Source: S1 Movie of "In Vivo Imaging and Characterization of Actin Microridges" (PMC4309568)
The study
The authors image the superficial epithelial cells of living zebrafish larvae, whose surface carries labyrinth-like actin ridges called microridges, and study what these ridges are made of, how they behave over time and what regulates them.

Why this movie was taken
It is part of the basic description of microridge composition. VASP is a protein associated with focal adhesions and thought to have a role in F-actin assembly. Epithelial cells of a larva at 2.5 days post fertilization transiently express two markers from the krt4 promoter: Lifeact-Ruby (red), which labels all F-actin, and EGFP-VASP (green), which reports where VASP is. No drug or wound is mentioned. Layout: left, Lifeact-Ruby; middle, EGFP-VASP; right, overlay of the two. Spinning disk confocal; the matching figure panel is a single plane. One image every 15 s for 14 min 45 s (60 frames); the clock in the right panel runs from 0 to 885 sec. No scale bar is visible in the frames supplied, and no scale is stated for the movie.

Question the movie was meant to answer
Where is VASP relative to F-actin in these cells, and how do the two signals behave over time?

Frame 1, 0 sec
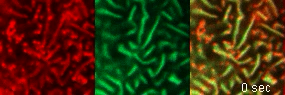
The outermost epithelial cells of the larval skin build microridges, long low folds of the apical membrane held up by actin filaments. In other work on fish skin, these ridges contain a branched, Arp2/3-dependent actin network, and they are thought to help hold mucus on the surface. VASP can bind barbed ends and filament sides, favouring elongation and bundling, so its position may hint at where filaments are being assembled or organised. Its presence alone does not prove that it is acting there. The movie asks whether VASP stays with the actin as the ridges change.

At the start, the apical surface carries many short, mostly separate ridges, some straight and some curved or bent, rather than one connected labyrinth. EGFP-VASP runs along nearly the full length of most ridges instead of only capping their tips, and Lifeact-Ruby follows the same lines. The match is not complete: Lifeact is brightest in compact spots between ridges and at some ridge ends, where VASP is comparatively weak. These spots are possibly short actin pegs or endocytic actin patches; one frame cannot tell. The thin VASP-rich edges along some ridges could come from slight misalignment or delay between channels, so I would not read them as separate layers.

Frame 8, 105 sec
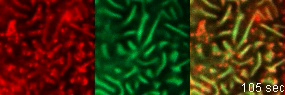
The microridges are being remodelled piecemeal within two minutes, and VASP stays on the actin as they change. Near the field's lower edge on the right, a long ridge loses its far stretch between 30 and 60 sec. That stretch was rich in Lifeact but poor in VASP, and the remaining end then gathers into a compact spot carrying both markers. Breakage, local disassembly or retraction could explain this. Two ridges meeting in a V come apart, and the curved central ridge separates from its thicker neighbour. Elsewhere, a short kinked ridge becomes a longer, smooth arc, so the surface is reshaping rather than simply losing ridges, while the two long central ridges largely hold their positions.

VASP follows both stable and changing ridges, without consistently marking growing tips. It may therefore help maintain or bundle filaments along the ridge, though this is only a correlation. The large Lifeact-rich, VASP-poor cluster on the left persists throughout, making a single brief endocytic event unlikely there.

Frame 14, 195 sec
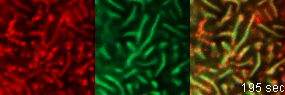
Microridges are now joining as well as breaking, at two places. The longer of the two central ridges extends toward a neighbouring segment; EGFP-VASP begins to span the gap by about 165 sec and is stronger there at 195 sec. Lifeact reaches the join over the same period, although it stays spotty along the lower segment. New assembly across the gap or lateral merging of ridges could both produce this, and neither marker proves that the filaments themselves have fused. At the other long ridge, a short side branch meets the shaft: VASP is largely continuous by about 150 sec and Lifeact by about 180 sec.

Nearby, a broad VASP-containing patch dims and breaks into small spots, while the compact spot left by the earlier ridge loss draws out into a taper along its ridge. The curved ridge beside them barely changes.

The Lifeact-rich, VASP-poor cluster on the left opens into a beaded strand from about 165 sec, so it is a changing actin assembly rather than a fixed one. A new Lifeact-rich spot also appears just beyond the curved ridge's upper end around 150–165 sec and persists with little VASP. VASP therefore seems to favour ridge-organised actin over these spots, probably reflecting different filament architecture.

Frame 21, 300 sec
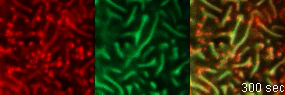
The joined central ridge is partly coming apart even though its VASP link persists. EGFP-VASP still runs as a thin line through the join at 300 sec, but the lower segment, thick at 195 sec, narrows and dims from about 270 sec while Lifeact around it resolves into scattered spots. The ridge actin is probably being disassembled or reorganised into peg-like clusters. Local sinking out of the imaging plane is also possible, though other nearby ridges stay sharp.

Immediate neighbours go opposite ways. Left of the join, a short, faint ridge lengthens and gains VASP along its shaft, mostly after 240 sec, with Lifeact strongest at its ends. The stubby ridge beside it loses its inner part and shrinks toward a spot. VASP also builds up where a side branch meets the other long ridge.

Thus VASP rises and falls with individual ridges, consistent with local recruitment and loss, but not showing that it drives either. The Lifeact-rich strand on the left breaks into separate spots, still VASP-poor.

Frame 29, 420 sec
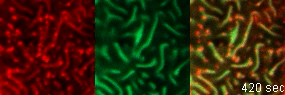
The joined central ridge now breaks fully: its lower segment, already thinning, vanishes between 315 and 345 sec as VASP and the scattered Lifeact spots there fade together. The upper ridge survives, ending beside a compact Lifeact-rich cluster, so the link was not enough to preserve the join. Loss here is local, because the neighbouring short ridge keeps lengthening toward the vacated area. To the right, a small oblique ridge that was already dimming disappears, while a hooked ridge becomes continuous with the patch at its upper end by about 375–420 sec.

The other long ridge is being dismantled unevenly. VASP leaves its upper shaft, falling by about half between 330 and 420 sec, while a broad VASP spindle forms where the side branch meets it. Lifeact under the spindle drops by roughly a quarter instead of rising, and by 405–420 sec it lies in beaded lines along the old shaft, beside the spindle and down to the surviving central ridge's end. VASP is therefore not simply a readout of F-actin amount. It may be drawn from the shaft and held at the membrane or by other partners while the filaments reorganise, though Lifeact could also under-report some actin.

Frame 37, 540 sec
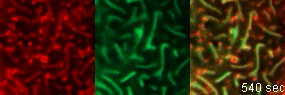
The ridges exchange a shared end, and the surviving central ridge starts rebuilding in a new direction. Its lower leg fades in both channels between 435 and 480 sec, back to the bend, but the foot of that leg is not lost with it: a thin VASP tail from the spindle now reaches the foot, forming an L-shaped streak from about 450 to 510 sec before the tail weakens. Actin and VASP at a ridge end can therefore change partners within about a minute. From about 480 sec a short new foot carrying VASP and Lifeact grows sideways from the central ridge's bend, while its upper shaft stays put, so its turnover is concentrated at the end.

The Lifeact-rich cluster beside the lost leg takes another path, rounding up by 435–465 sec and opening into a small ring by 525–540 sec, with VASP mostly to one side. Actin around a vesicle or the rim of a surface peg could look like this; without a membrane marker I cannot choose.

The VASP spindle shortens into a compact patch above its thinning tail, outlasting most of the Lifeact beads beside it. This strengthens the case that VASP can persist where Lifeact-labelled actin is sparse. The neighbouring short ridge that had been lengthening now dims, its lower end giving way to Lifeact-rich spots, so growth was reversible.

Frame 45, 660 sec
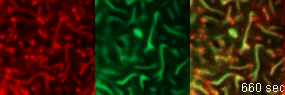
Microridge actin is being sorted into compact bodies in one place and longer ridges in another. The VASP spindle's tail fades to little more than background by about 585–600 sec, and its body tightens into a sharp, isolated oval. Lifeact, at first mostly a spot on one edge, spreads over more of the oval by 645–660 sec. The body now carries both markers, possibly because filaments condensed or reassembled there.

The Lifeact ring collapses between 555 and 585 sec into a beaded bar beside a short VASP streak, which later dims. Its short life suits a transient actin rearrangement, but does not identify a vesicle or a peg.

Below, a straight ridge lengthens and curves toward its short, hook-shaped neighbour. Lifeact crosses the gap between 585 and 615 sec at nearly the level of the weaker ridge. VASP rises there between about 600 and 660 sec and remains only about a third as strong as along the ridge. Actin thus seems to bridge first with VASP following, but the lag is only one or two sampling intervals. The central ridge keeps its shaft, but its sideways foot draws into a broad base and its upper hook is lost.

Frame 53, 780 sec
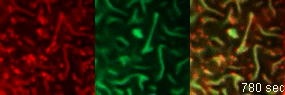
Microridge actin is consolidating again, and the relation between the markers differs between sites. At the junction between the curved ridge and its hook-shaped neighbour, which Lifeact had already crossed, EGFP-VASP builds up further until about 735 sec and then holds. The two ridges now look evenly joined, partly because VASP along the curved ridge itself has dimmed. VASP may reinforce a link after actin reaches it, but the evenness is not all new recruitment. At the central ridge's upper end, Lifeact runs on to the neighbouring ridge, reaching ridge-like strength at about 750–765 sec across a stretch with almost no VASP, and is already thinning by 780 sec.

The central ridge's base changes direction: its sideways foot weakens while a new extension carrying both markers grows toward the side of the leg lost earlier.

Left of the central ridge, hazy VASP along the upper edge of a dark oval sharpens into a short ridge from about 735 sec, as Lifeact extends along it. The lower edge fades, suggesting local organisation of material already present, though a membrane fold rising into focus could contribute. Below it, the beaded actin gathers with VASP into a compact cluster, leaving VASP-poor spots alongside.

The short, straight ridge nearby thins in both channels. VASP thus has no fixed lead or lag relative to Lifeact.

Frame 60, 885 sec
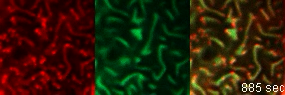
Microridges keep turning over to the end, with losses and gains side by side. The central ridge's shaft, in place for most of the movie, dims: its Lifeact falls by about a third and becomes beaded, while VASP falls by about a quarter and still traces it to the base. Several neighbouring ridges dim by a similar quarter, so a small focus change or bleaching may contribute; the shaft's loss of Lifeact is only modestly greater. At the base, the sideways foot shrinks to a Lifeact-rich spot and VASP moves into the newer extension. The upper Lifeact link to the neighbouring ridge comes apart by about 795–810 sec without ever gaining VASP, so early actin contact does not always mature.

Below it, a small Lifeact-rich cluster gains VASP from about 810 sec, whereas the larger cluster beside it separates into a VASP core and Lifeact-rich edge spots. The VASP-rich oval broadens into a triangle, with Lifeact concentrated toward the ridge above. The short ridge on the left narrows and brightens in VASP. The tall hooked ridge to the right stays whole but bends sharply. The wavy ridge below loses its far tail while its joined part brightens in both markers.

Overall, VASP marks most microridges along their length and moves with their remodelling, but its ratio to F-actin varies. That fits a role in organising filaments; testing it would require perturbing VASP.

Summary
The superficial epithelial cells of the larval skin maintain microridges, actin-supported folds of the apical surface, by continual local remodelling. In other work these ridges contain Arp2/3-dependent branched actin (PMC6704121); VASP can elongate and bundle filaments (PMC10917064). Here EGFP-VASP ran along most ridges from 0 sec, while many compact Lifeact-rich spots carried little of it. A long ridge lost its far stretch between 30 and 60 sec. Two central segments became linked in both markers by 165–195 sec, then the lower one disappeared between 315 and 345 sec. As VASP left the upper shaft of the other long ridge, a VASP spindle formed by 420 sec, condensed to an oval by 660 sec and was triangular at 885 sec. The surviving central ridge lost its lower leg at 435–480 sec; the foot of that leg was briefly taken over by the spindle's VASP tail. The ridge grew a sideways foot, later replaced by an extension in another direction. Another ridge joined its hook-shaped neighbour: Lifeact crossed the gap at 585–615 sec, VASP followed at about 600–660 sec and built up until about 735 sec. Neighbouring ridges often had opposite fates, so control is probably local. Toward the end the central ridge and several neighbours dimmed in both markers while the wavy ridge brightened.

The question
The movie answers the question clearly for location and partly for dynamics. VASP lies along most microridges, including their shafts, and is not confined to tips; the frames at 0, 195 and 885 sec show this. It usually appears, moves and disappears with ridge actin, as in the loss at 315–345 sec. The match is incomplete: Lifeact-rich spots remain VASP-poor, and the spindle at 420 sec is VASP-rich although Lifeact beneath it has fallen. Neither marker consistently leads. Fifteen-second sampling, a single field and possible focus changes limit fine timing. Expressed VASP may not match the endogenous protein's distribution, and colocalization cannot show whether VASP drives assembly.

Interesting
1. The VASP spindle grew as VASP left the shaft above it, then condensed into a compact body that Lifeact later covered more fully. This could be a ridge collapsing into a bundled actin store, or VASP held on membrane. The shape change is clear, the cause uncertain. Photobleaching VASP and actin separately, with a membrane marker and z-stacks, would help distinguish them.

2. Lifeact-rich, VASP-poor spots and strands persist beside VASP-rich ridges, suggesting two actin architectures. I am fairly confident of the difference, but not of their identity as pegs or endocytic patches. Membrane, clathrin and Arp2/3 markers, followed by electron microscopy of the same cell, could identify them.

3. Lifeact crossed one junction one or two frames before VASP began to fill it, and that link lasted to the end. Another Lifeact link, strongest at 750–765 sec, never gained VASP and was gone by 795–810 sec; yet an earlier join carrying both markers also broke. VASP might help links mature without guaranteeing their survival. This is tentative, from few events and a lag near the sampling limit. Scoring many junctions with faster imaging, then removing or mislocalizing VASP, would test it.

